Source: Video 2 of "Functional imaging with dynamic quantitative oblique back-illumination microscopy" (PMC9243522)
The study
The authors develop a label-free method that images phase (related to refractive index and dry mass) in thick scattering samples, and colour-codes each pixel by how its phase fluctuates over time. They test it on live human umbilical cord mesenchymal stromal cells grown on porous Cultispher G microcarriers in a stirred bioreactor, sampled onto a slide.

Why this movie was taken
It is the faster of two recordings of the same microcarrier (8 Hz for 1 min; the other is 1 Hz for 8 min). Single panel, 40x objective, no stain. Grey is the phase time-lapse. Colour is a functional map computed from the recording and overlaid on it, so hue is not an instantaneous reading: red to yellow means slower and green to blue faster fluctuations; a separate red-to-purple scale also runs slower to faster. Pixels classed as non-cell are uncoloured. The clock runs from 0.125 to 60 s, 0.125 s per frame. No scale bar; microcarriers are about 150 to 300 µm across. Culture day is not stated.

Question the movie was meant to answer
Where on the microcarrier are there fluctuating, cell-like signals at this imaging rate, and do their dynamics differ between or within cells?

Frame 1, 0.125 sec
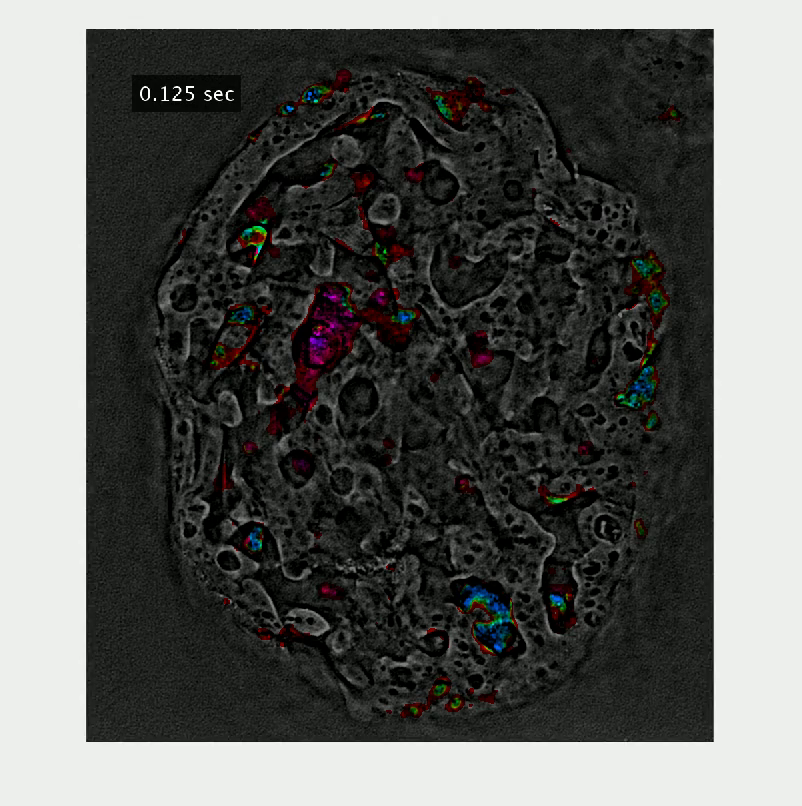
Human umbilical cord stromal cells are living on and inside a microcarrier, a porous bead of cross-linked gelatin. Such cells grip gelatin through integrins, spread along its walls and can enter its pores, so a stirred bead offers them both outer and sheltered inner surfaces. Without a stain, contrast comes from refractive index, roughly dry mass. In living cells, motor-driven organelle traffic, cytoskeletal and membrane movement and passive thermal jostling all shift that mass, whereas a stationary matrix should fluctuate little. The minute of recording tests where such motion occurs and how fast it is.

The gelatin forms a pitted, folded scaffold, mostly classed as non-cell. Cell-like activity is patchy: flattened patches line parts of the outer rim, and others occupy internal cavities, consistent with colonisation of both surfaces. Several patches have faster-fluctuating interiors and slower margins, probably granule-rich cytoplasm bounded by thin, adherent edges. A large elongated patch in one inner cavity falls mainly on the separate scale; it could be a cell cluster or a different cell state, but debris or loose matrix is not excluded. Because the map summarises the recording, it already reports these rates, but this single frame shows no movement and cannot establish viability or cell number.

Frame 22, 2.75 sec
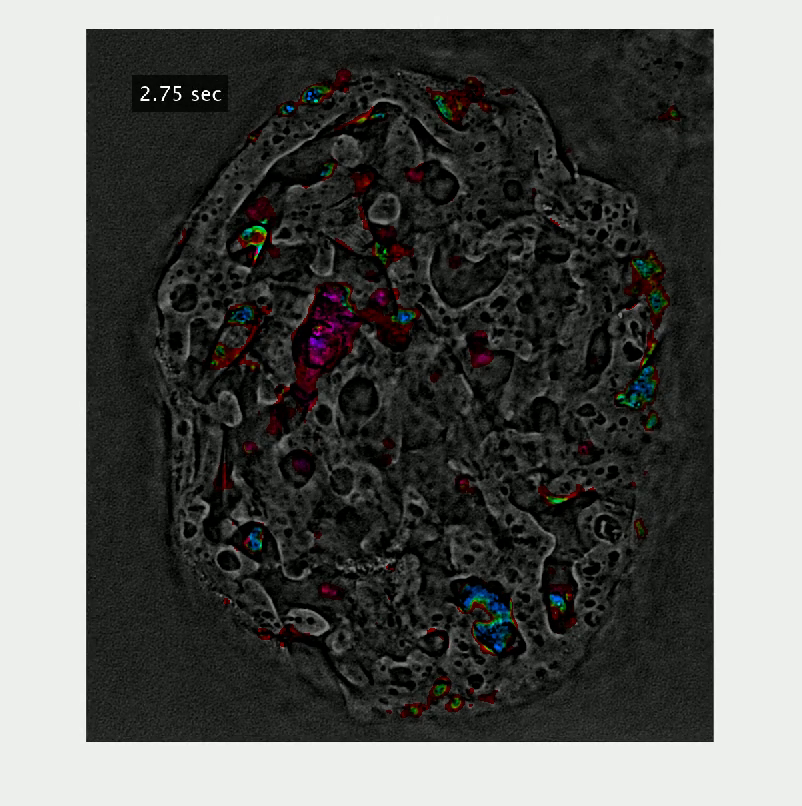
The cells and their gelatin support stay in place over these 2.6 seconds, with no visible crawling, rounding or detachment. That fits the timescale: stromal cells on flat substrates typically migrate at tens of micrometres per hour or less, so a cell would move only a few hundredths of a micrometre here.

Mass inside one structure is already shifting, however. Grains in the elongated inner patch brighten and dim by about three times the noise of the gelatin, and the bright grain in a small rounded body beside it jitters by a fraction of a micrometre. No grain travels along a path yet, although motor-driven organelles in other cells can cover a micrometre or more in this time.

The pore walls and rim hold their positions, so the bead is not noticeably drifting or deforming. This weakens whole-bead motion as the source of the patchy fluctuations and favours local movement, in cytoplasm or in loose material jostling in a pore. The steady rate pattern adds no independent evidence, since the map summarises the recording.

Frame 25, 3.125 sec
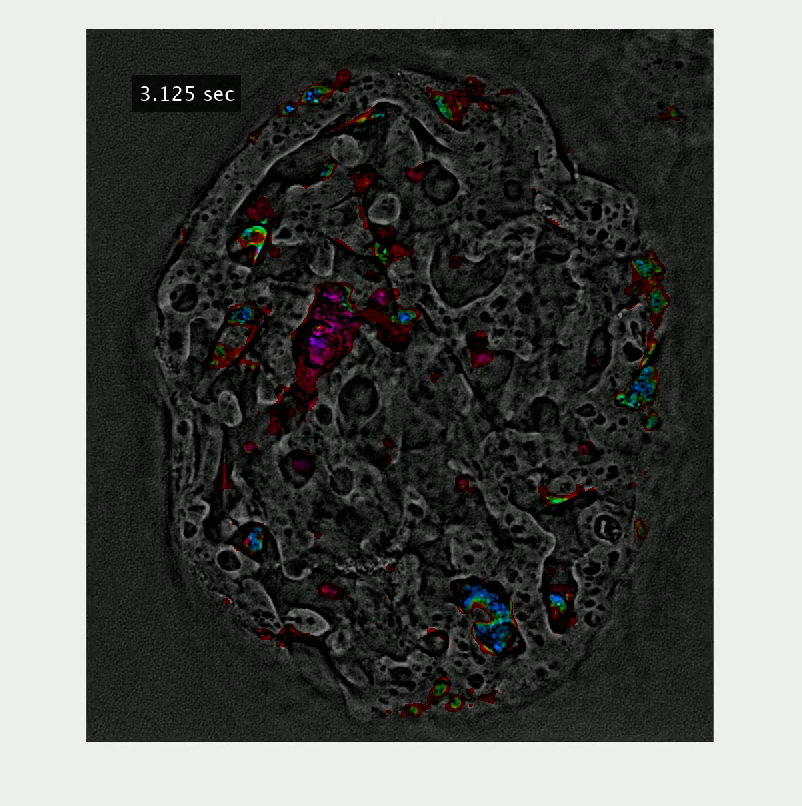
Most cells show no resolvable change over these 0.375 s: the phase texture on the rim and in the pores stays in register with the gelatin. Only the grains of the elongated inner patch and the small body beside it change a little above the noise, without travelling. A motor-driven organelle moving at about 1 µm/s, typical of other cells, would cover less than 0.4 µm, close to the optical resolution, so near-stillness here does not argue against active transport.

The cell-like patches do not all share the fast-interior, slow-margin pattern noted earlier. One in an upper pore, just inside the outer wall, has a slow core with a faster border. In a neighbouring elongated pore, fluctuating material flanks an oval centre classed as non-cell. That could be a spread cell whose organelles jostle around a quieter nucleus, but a gelatin strut with cytoplasm wrapped around it would look similar. With no nuclear marker, the two cannot be separated.

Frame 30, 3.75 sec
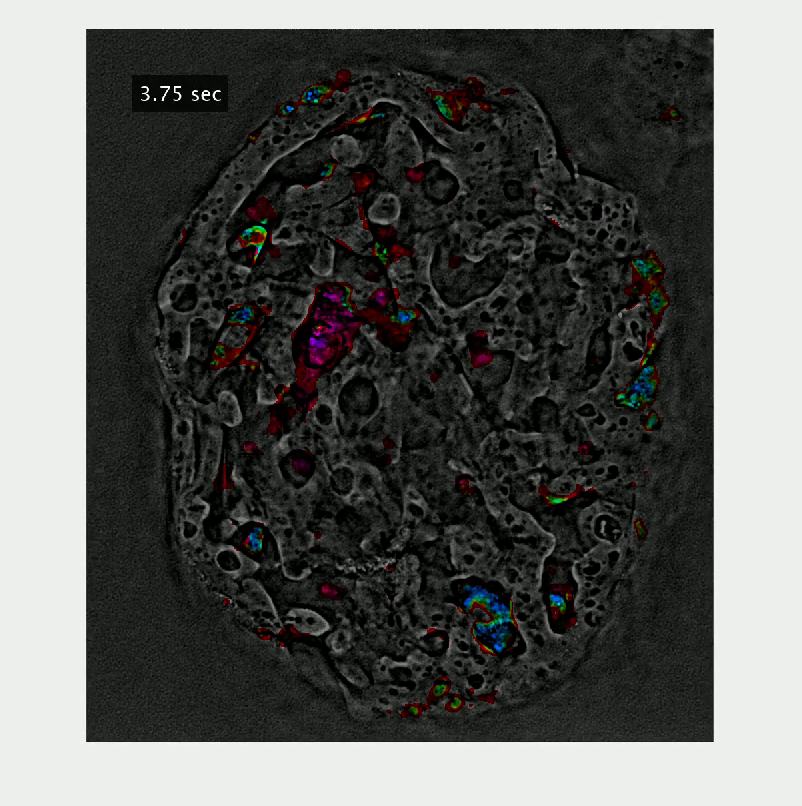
Most cells make no resolvable movement over these 0.625 s: the phase texture on the rim and in the pores stays in register with the gelatin, while grains in the elongated inner patch and the small rounded body beside it flicker above the noise. Adhesion and shape turn over across minutes to hours in cultured stromal cells, so this shows only that no abrupt contraction or detachment occurred. Brief intracellular movements could still go unresolved.

On the upper outer rim, two neighbouring cell-like bodies each have a fast-fluctuating core and a slower border, and a narrow slow strip joins them. They may be two cells touching through thin, organelle-poor edges, or two thicker parts of one cell spread along the gelatin. Without a membrane or nuclear marker, the patches cannot be counted as cells. The slow borders also need caution: as well as thin cytoplasm, they could reflect gradual membrane movement, or edge pixels that mix cell signal with quieter surroundings.

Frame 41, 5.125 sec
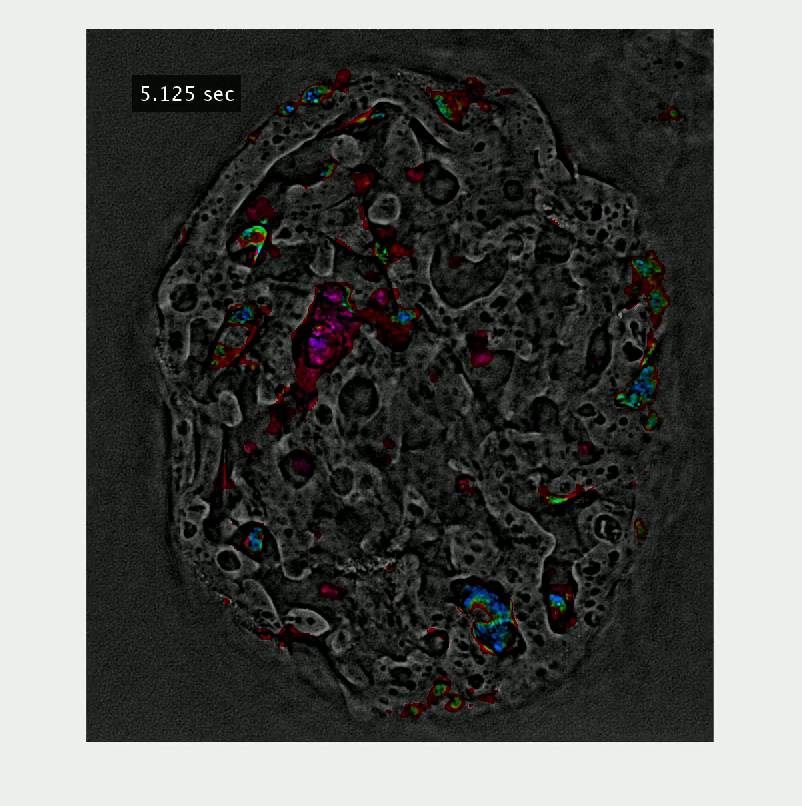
The cells and their gelatin support hold position over these 1.4 s: the phase texture on the rim stays in register with the walls. Inside the elongated inner patch the grains are redistributed by about three times the noise, so mass moves within this structure while the structure itself stays put. Small-scale rearrangement inside stable bodies therefore probably drives the mapped fluctuations.

The sheltered cells do not appear uniformly slower than the exposed ones. A large patch in a cavity near the lower rim has extensive fast-fluctuating areas, as do patches on the outer surface, while other pores hold mostly slow material. Being inside the bead thus does not by itself predict slow dynamics here. Local differences in organelle content, spreading or metabolic state could contribute, but so could focus. A slower curved band in the large cavity patch borders a smoother, granule-poor disc beneath a granular arch, so it might mark the edge of a nucleus, or a contact between cells. Without ATP depletion, active motion cannot be separated from thermal jostling.

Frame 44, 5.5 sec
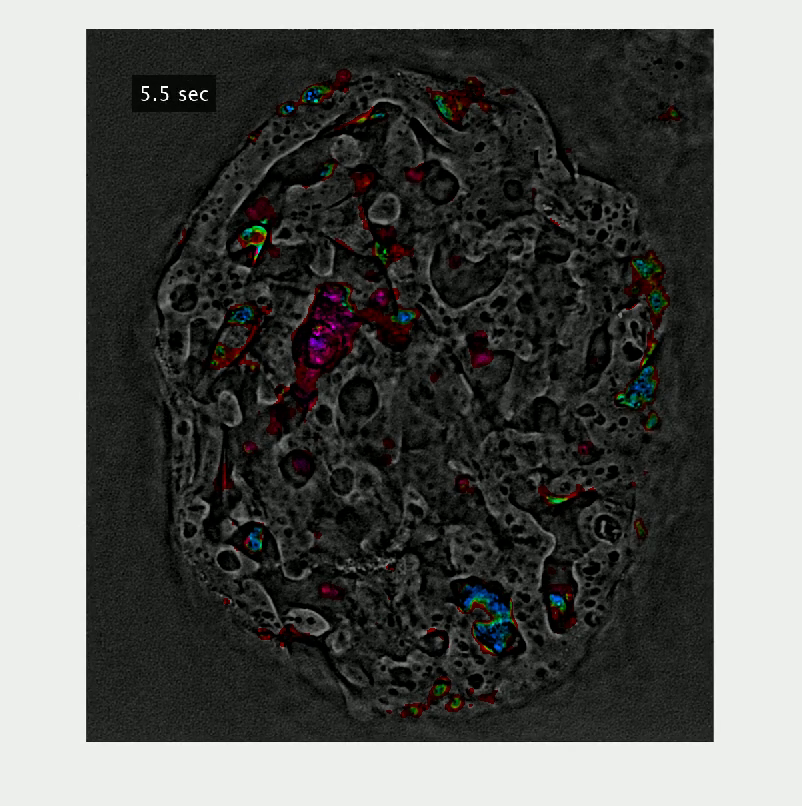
The cells and gelatin make no resolvable whole-body movement over these 0.375 s, and only the grains of the elongated inner patch change clearly above the noise. Most organelle shuttling or thermal jostling therefore stays below what can be followed by eye.

The elongated patch in the inner cavity is not uniform: its core fluctuates faster than its tapering tail, broadly repeating the fast-interior, slow-margin pattern of several other patches. A strip along its upper flank falls on the main scale, and a slow bridge joins it to a neighbour with a fast spot. This could be a cluster of cells in different states, with thin processes between them, though trapped debris beside living cells would also fit.

Clear separate-scale signal appears only inside the bead, while rim patches use the main scale. Sheltered cells may differ in state, perhaps through crowding or nutrient supply, but deeper, defocused cells or loose matrix could produce the same distribution. Viability remains untested.

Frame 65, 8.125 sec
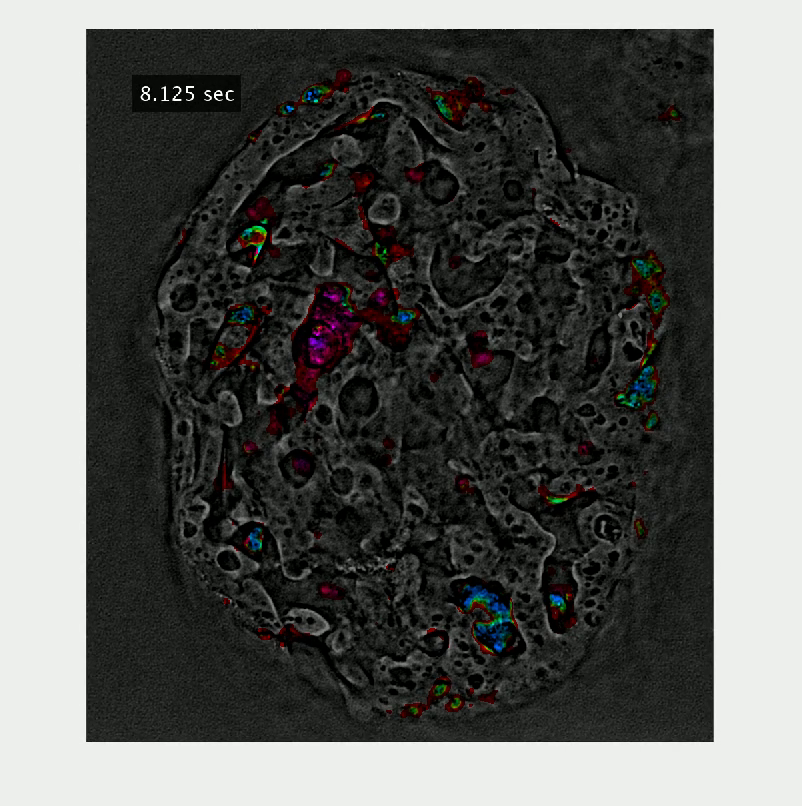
The cells stay attached over these 2.6 s, and the gelatin walls hold still. Grains in the elongated inner patch are redistributed by nearly three times the noise, while the large lower cavity patch changes only slightly. No granule can be followed from one place to another, although an organelle running steadily at about 1 µm/s could have crossed a few micrometres. That does not rule out motor transport: in other cells, lysosomes alternate bursts of transport with short diffusive motions and pauses [PMC8774281].

Several small bodies inside the bead, including a lobed one beside the slow-cored patch near the outer wall, are slow throughout and lack a fast interior. They may be thin processes, cells cut by the focal plane away from their granule-rich cytoplasm, or less active cells. The lobed body's internal bright spot tightens here, about twice the noise, so mass does shift inside it. Lobing could suggest blebbing, but loose debris would fit too, and no bleb is seen to swell.

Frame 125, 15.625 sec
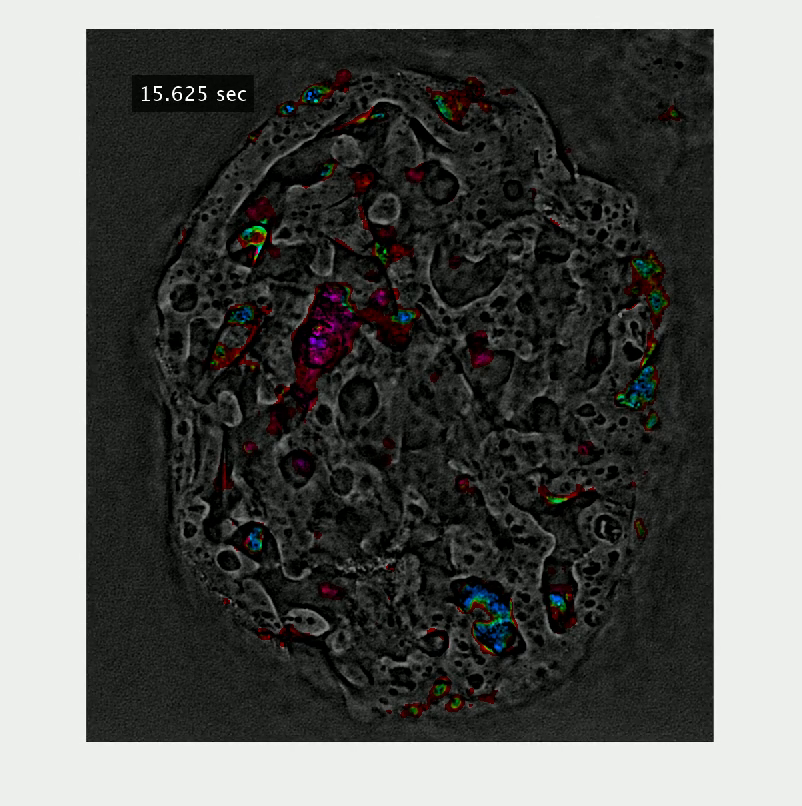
Material inside two sheltered bodies rearranges visibly during this 7.5 s interval, the longest gap so far, while the attached patches and gelatin walls stay put. In a round pore below the elongated inner patch, a faint, diffuse body gains a compact bright grain from about 12 s. The grain brightens and shifts sideways by roughly 1 to 2 µm, if the bead is 150 to 300 µm across. It may be an organelle or particle moving into focus, or several gathering. The grains in the elongated patch are also redistributed, by about five times the noise.

Most other cells show only small changes. Vesicles and granules held in a crowded, cytoskeleton-filled interior typically wander only a few tenths of a micrometre in this time, enough to alter phase at a point without visibly moving anything.

The slow, lobed body beside the slow-cored patch looks a little less distinctly lobed now, and a second faint spot has appeared in it. Blebs in other cells can swell within tens of seconds, but no growth is visible, which slightly weakens active blebbing as an explanation. A shift in internal mass or focus would fit.

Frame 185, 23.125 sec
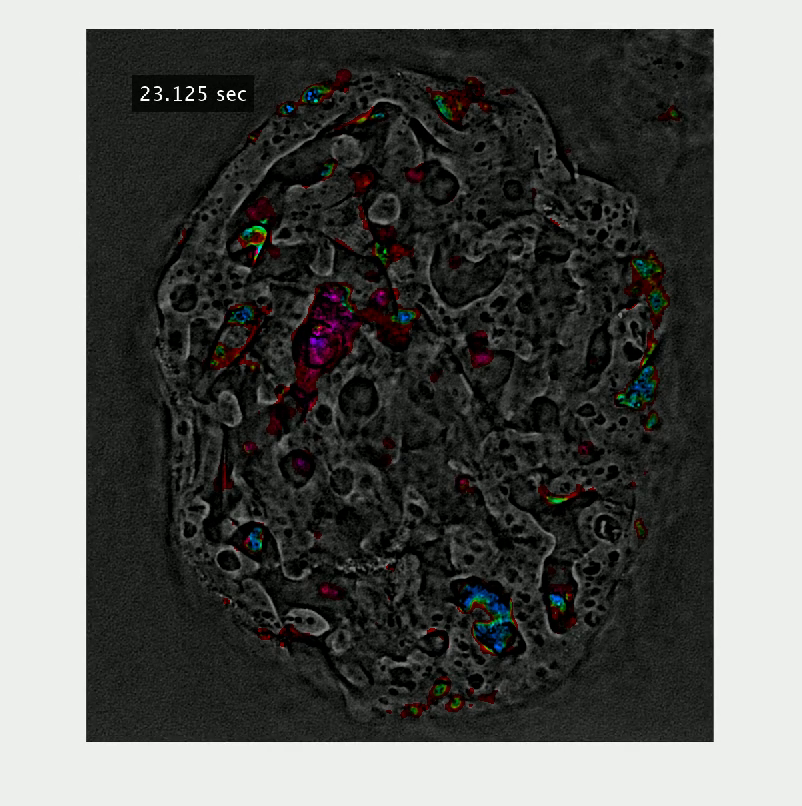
The cells remain attached through another 7.5 s: the phase texture of the rim patches stays in register with the gelatin walls. Inner material keeps moving locally. The grains of the elongated patch are again redistributed well above the noise, the compact grain in the round pore below it persists, and a small body near the middle of the bead loses a short taper that had extended from one end. The lobed body's softening does not progress, so it was probably an internal fluctuation rather than a bleb retracting.

The elongated patch thus keeps its coarse structure, including a rounded, dark-bordered core, while its contents move. Freely suspended micrometre-sized debris would typically diffuse a few micrometres in water in this time, so an unconfined suspension is unlikely. The contents are probably held inside a body or stuck to the gelatin. A rounded cell with mobile granules would fit. So would a dying or dead one, because granules in cells with a broken-down cytoskeleton can still jostle thermally.

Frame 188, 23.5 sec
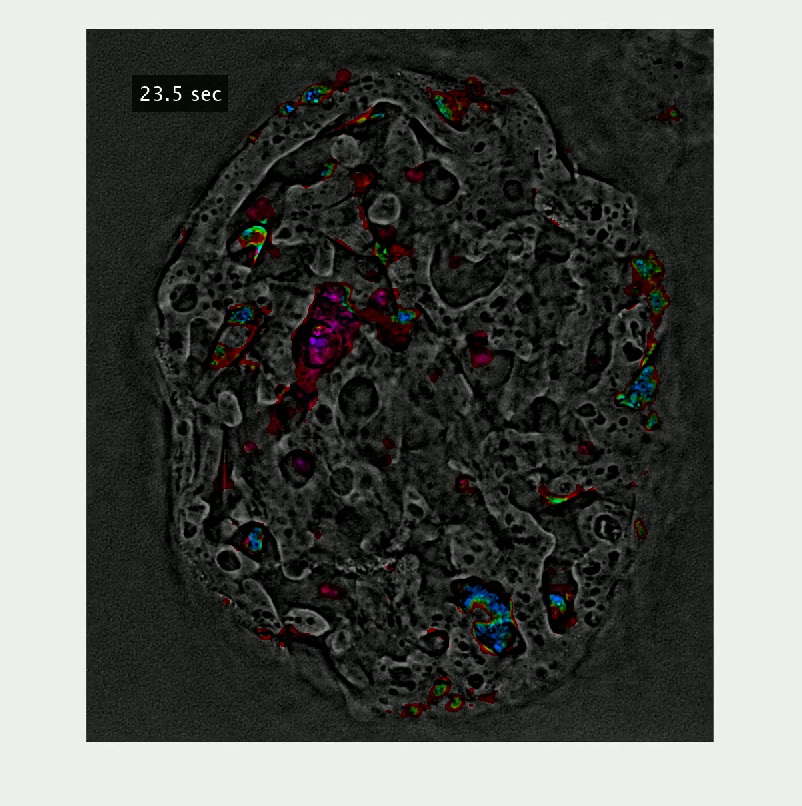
The cells and gelatin show no resolvable whole-body movement over these 0.375 s: the phase texture stays in register, and only the grains of the elongated inner patch change clearly above the noise. A granule jostling in crowded cytoplasm would typically wander about a tenth of a micrometre or less, below what can be followed by eye, though it could still alter the local phase. At 8 Hz, fluctuations faster than 4 Hz cannot be assigned a true rate, so even the fastest patches may contain motion quicker than the map can report.

The elongated inner patch has another internal difference: a small spot beside its faster core falls on the main scale, surrounded by separate-scale material. This could be part of a cell on or within a mixed cluster, or a distinct region of one cell, such as a granule-rich pocket. Material overlapping in depth could produce the same mixture, so it does not establish two cell states.

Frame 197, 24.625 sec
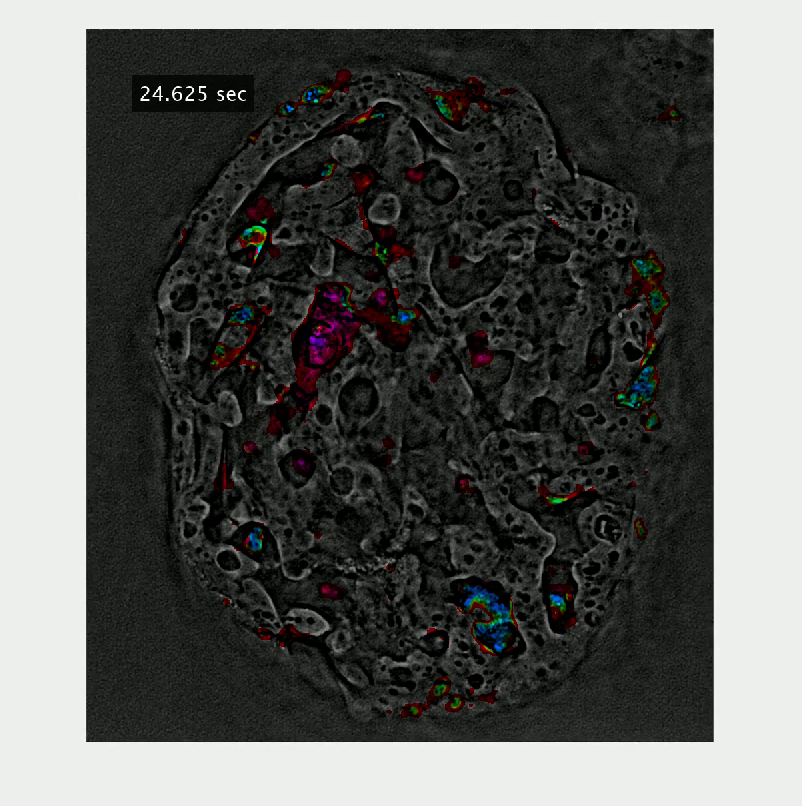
Mass gathers or comes into focus inside a small body near the middle of the bead: from about 24.6 s a compact grain begins to stand out at one end of its formerly even texture. Grains in the elongated patch also change by about four times the noise over these 1.1 s. The attached rim patches and pore walls stay in register. An unbroken organelle run at about 1 µm/s could cover roughly a micrometre, but no grain is seen to travel that far, so where the new grain came from is unclear.

Just outside the bead's upper flank, a small, mostly slow patch lies in faint, grainy material separated from the main rim. It could be a detached cell or fragment, or part of a neighbouring bead or cell mass lying largely out of focus. It stays in place, which argues weakly against a small, freely diffusing particle. Its signal also shows that cell-like classification does not require visible attachment to this bead, so isolated slow patches are weaker evidence for living, adherent cells than structured patches along the gelatin.

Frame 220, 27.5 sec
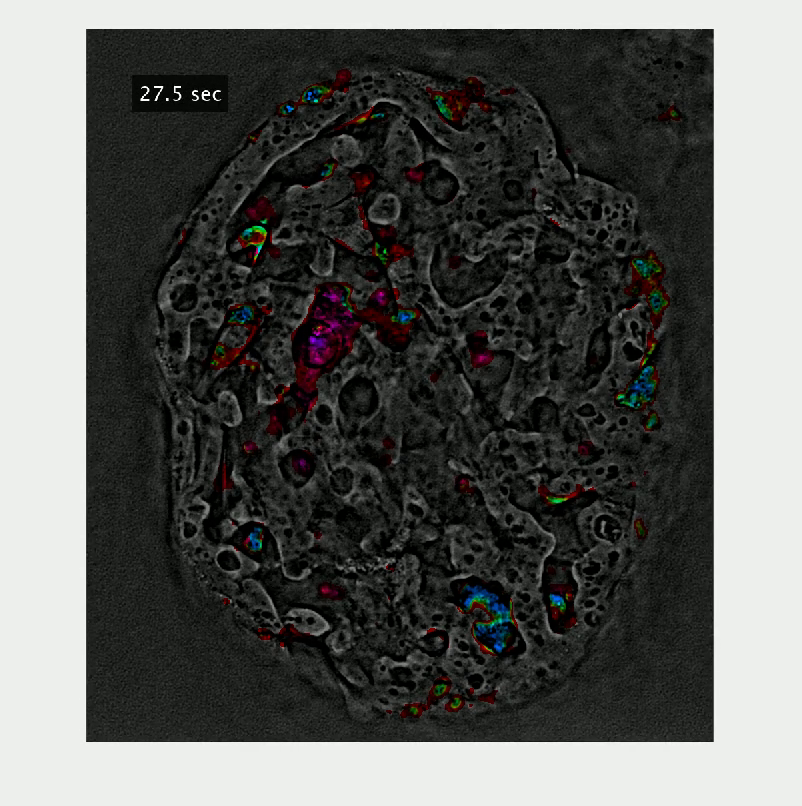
The attached cells and gelatin show no resolvable movement over these 2.9 s, but grains inside the sheltered bodies keep shifting. The new grain in the body near the bead's middle brightens further, and the grain in the round pore below the elongated patch moves by about half a micrometre. Such small steps suit particles held in crowded or enclosed surroundings.

Two neighbouring patches invite comparison. The slow-cored patch near the outer wall has a centre that still fluctuates enough to be classed as cell-like, as a nucleus might: in retinal epithelial cells, dry mass in the nucleus deforms less than in the cytoplasm, yet still moves [PMC9005622]. The elongated patch below it surrounds an oval that is classed as non-cell and is as quiet as the nearby gelatin. The oval could be a gelatin strut with cytoplasm wrapped around it, or a nucleus too quiet or defocused to pass the classification threshold. Neither structure has a nuclear marker.

